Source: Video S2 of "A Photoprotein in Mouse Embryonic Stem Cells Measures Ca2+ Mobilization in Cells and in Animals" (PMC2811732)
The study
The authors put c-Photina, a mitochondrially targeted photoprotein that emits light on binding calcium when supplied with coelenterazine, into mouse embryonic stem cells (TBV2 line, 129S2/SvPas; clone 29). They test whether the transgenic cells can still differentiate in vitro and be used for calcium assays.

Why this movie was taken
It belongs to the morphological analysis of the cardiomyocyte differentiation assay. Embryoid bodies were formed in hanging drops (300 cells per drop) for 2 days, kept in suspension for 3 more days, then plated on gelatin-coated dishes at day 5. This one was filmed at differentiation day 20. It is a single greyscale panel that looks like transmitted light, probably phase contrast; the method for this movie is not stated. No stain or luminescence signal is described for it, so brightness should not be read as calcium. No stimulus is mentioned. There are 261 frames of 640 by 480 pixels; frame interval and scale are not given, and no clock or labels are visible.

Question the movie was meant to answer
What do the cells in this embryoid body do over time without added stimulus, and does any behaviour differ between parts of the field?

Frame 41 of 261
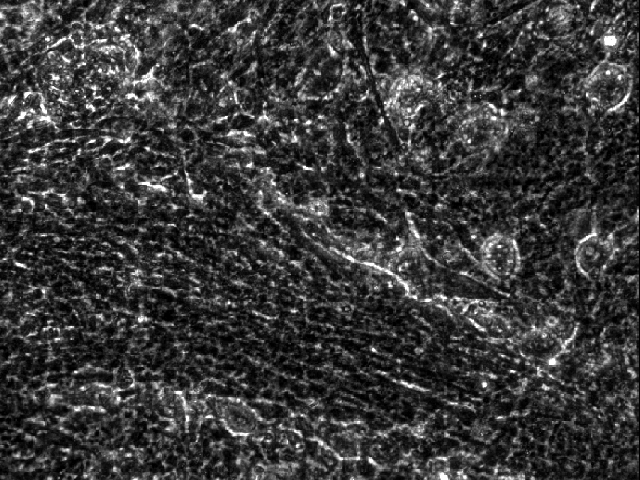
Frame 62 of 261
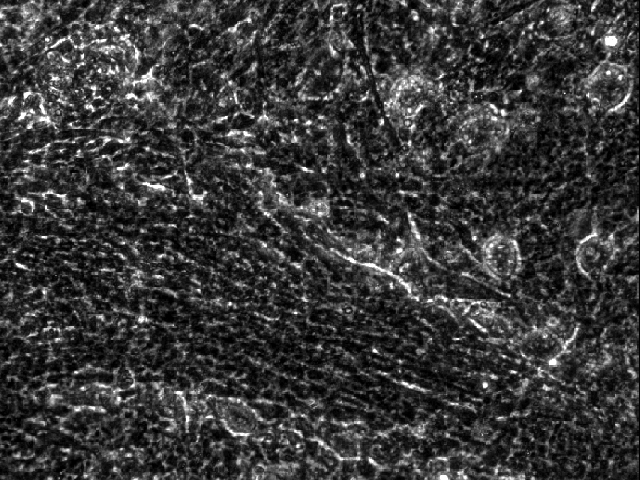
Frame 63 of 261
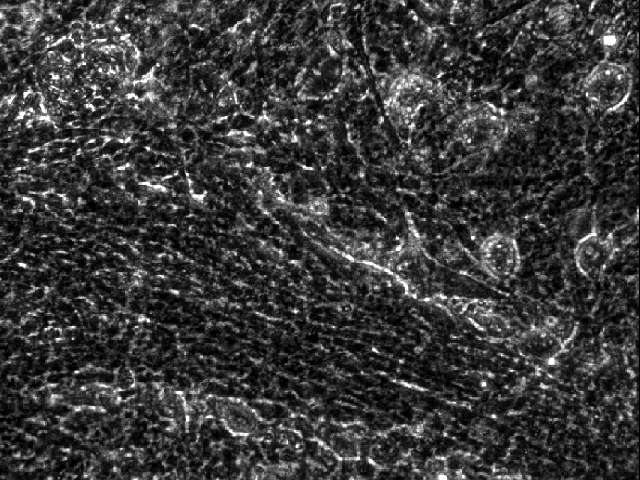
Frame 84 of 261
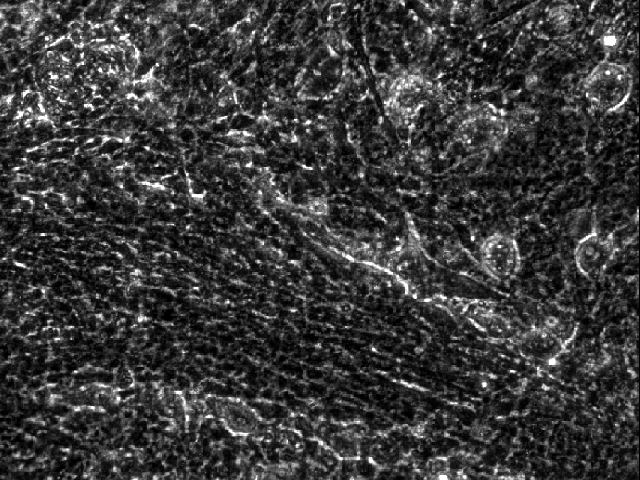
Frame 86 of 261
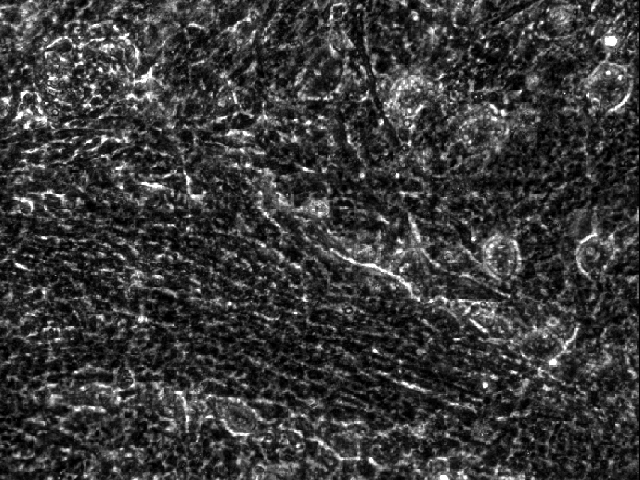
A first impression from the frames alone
The deep sheet joins according to the time since its own last contraction, like a region with a long recovery period. From the notes: the deep sheet shortens only in the twitches starting at 41, 62, 105, 155, 186 and 230. The gap before each beat does not predict this, but the time since the deep sheet itself last contracted separates the beats better. Beats that recruit it come 21, 31, 43, 44 and 50 frames after its last contraction. Beats that fail come 15, 16, 20, 20, 27 and 35 frames after it. Every beat at 20 frames or less fails, every beat at 43 or more succeeds, and the range between is mixed. The far end was also recoiling at frames 1-5; if that was an active beat, the failures at 14 and 28 and the success at 41 fit the same rule. Established: tissue that recovers slowly or is weakly coupled can follow only some of the beats that drive it. Inference: the deep sheet is a driven region with intermittent block and memory of its own activation, because it never contracts alone and its peak tends to trail the border by about a frame. The event count is small and the threshold was found after the fact.

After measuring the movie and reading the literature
Part of a beating sheet skips some beats
In one patch of beating heart cells grown from mouse stem cells, part of the muscle sheet joined 6 of 14 beats fully and barely shortened on the other 8, and whether it joined may depend on how long the tissue had rested.

What cannot be tested here comes first: this is motion, not voltage or calcium, in one embryoid body with 14 beats. The mechanism is untested, and the rest-dependence is suggestive only.

The observation itself is firm. The deep right-hand part of the aligned sheet shortens by 1.1-1.5% on 6 of 14 beats (41, 62, 105, 155, 186, 230) and by at most 0.17% on the other 8, with nothing between. Raw pixel change gives the same two classes, and the sheet never shortens outside a main-body beat (at most 0.02%). The left end of the sheet is only towed. The border moves equally in both classes, so a region is failing to respond to an otherwise normal beat.

The parts start in order: the top-left mass before the body in 14 of 14 beats, the border before the deep sheet in 6 of 6, with most lags below one frame. Once, at frames 168-171, the mass beats alone at full size, inside the longest pause. This favours a chain of unreliable links over a separate pacemaker in the deep sheet.

The first reader's rule is partly right. Rest since the sheet's own last contraction separates the classes with AUC 0.92 (p=0.009), using an earlier deep beat inferred from residual shortening in frame 1. But after correction for six predictors this becomes p=0.04 one-sided or 0.086 two-sided, and 0.14 or 0.28 on the 11 beats that need no inference. Rests of 27-35 frames fail while 21.6 and 30.9 succeed. The preceding gap, which the first reader dismissed, matters in combination: gaps above 21 frames recruit and shorter ones fail in 11 of 11 first and second beats, and 3 of 3 third beats recruit. The two-part rule sorts 14 of 14 beats, but it was found afterwards, scores 12 of 14 on leave-one-out, and a counting rule does equally well. Timed by the mass, the margin is 20.6 against 20.8 frames.

A driven region with slow recovery, perhaps partly reset by failed beats, remains the best explanation at about 55%; random block and counting block remain open.

In Video S1, the moving strand takes part in all 19 beats: no repeat, though no comparable sheet is present.

The source paper reports only the percentage of pulsing embryoid bodies. Rate-dependent regional block is known in paced stem-cell-derived sheets (PMC6610482), and propagation failure in ES-derived cardiomyocytes has a 1999 paper devoted to it, known here by title only. This is a clear spontaneous example of a known kind.

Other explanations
1. Counting block: after two failures the next beat always joins, plus an effect of a long gap. 18%. 'Third beat OR gap of 21 or more' also sorts 14/14, so this cannot be told apart from the own-rest rule here. Count alone is weak (AUC 0.74, p=0.14).

2. Block at random with constant probability, about 6/14. 20%. For: corrected p 0.04-0.09, and 0.14-0.28 on 11 beats. Against: OR rule p=0.004 and 0.02, though that rule was picked after the fact.

3. Deep sheet with its own pacemaker, or recruited beats starting there. 5%. Against: no deep-only event, border upstroke first in 6 of 6, mass first in 14 of 14. Sub-frame timing limits this.

4. Passive towing. Under 2%. Against: the two ends approach each other and local shortening reaches 1.5-2.6% in 6 of 6 recruited beats, with equal border pull in both classes.

5. Artefact (sampling, drift, focus). Under 1%. Recruited pulses span at least two frames, and raw pixels agree.

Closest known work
PMC6610482 (opened in passages), the nearest paper opened: atrial-like hiPSC cardiomyocytes in a narrow-to-wide pattern show intermittent regional and 2:1 block in the distal area as pacing quickens, attributed to source-sink mismatch and local dispersion of refractoriness. Same: a distal region follows only some beats. Differs: human, patterned, paced, optical mapping. Left as new: one spontaneous, unpaced mouse example seen by motion.

PMC4710702 (opened in passages): regional Ca2+ synchrony in hiPSC-cardiomyocyte clusters, lost with culture age. Same: regions of one cluster can be out of step. Differs: no recruitment rule in the passages read.

PMC8178324 (opened in passages): joined clusters synchronise to the longer interval. Differs: no intermittent following in the passages read. Its reference 28 confirms the existence and title of Igelmund 1999, Pflugers Arch, 'Action potential propagation failures in long-term recordings from embryonic stem cell-derived cardiomyocytes in tissue culture'. That paper is probably the closest precedent but could not be opened.

PMC6773847 (searched for block terms and Igelmund, no match): beat rate variability. Wenckebach-type block and concealed conduction are established cardiac physiology.

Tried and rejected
Previous gap alone (AUC 0.67, p=0.18), beats since recruitment (0.74, p=0.14), last two gaps (0.41), gap before previous (0.19), next gap (0.79, p=0.05; 0.68, p=0.19 on 11 beats). Mass-to-body delay: classes overlap. Border or mass strength: no clear class difference. Wenckebach-type lengthening: border-to-deep delays 0.77, 0.20, 0.31, 0.33, 0.51, 0.59 do not follow rest, e.g. the shortest rest (beat 62) has the shortest delay; too coarsely sampled to exclude. Weaker recruitment at 41 and 62: peaks lower but pulse areas similar (2.39, 2.55 versus 2.10-2.53), so probably sampling phase.

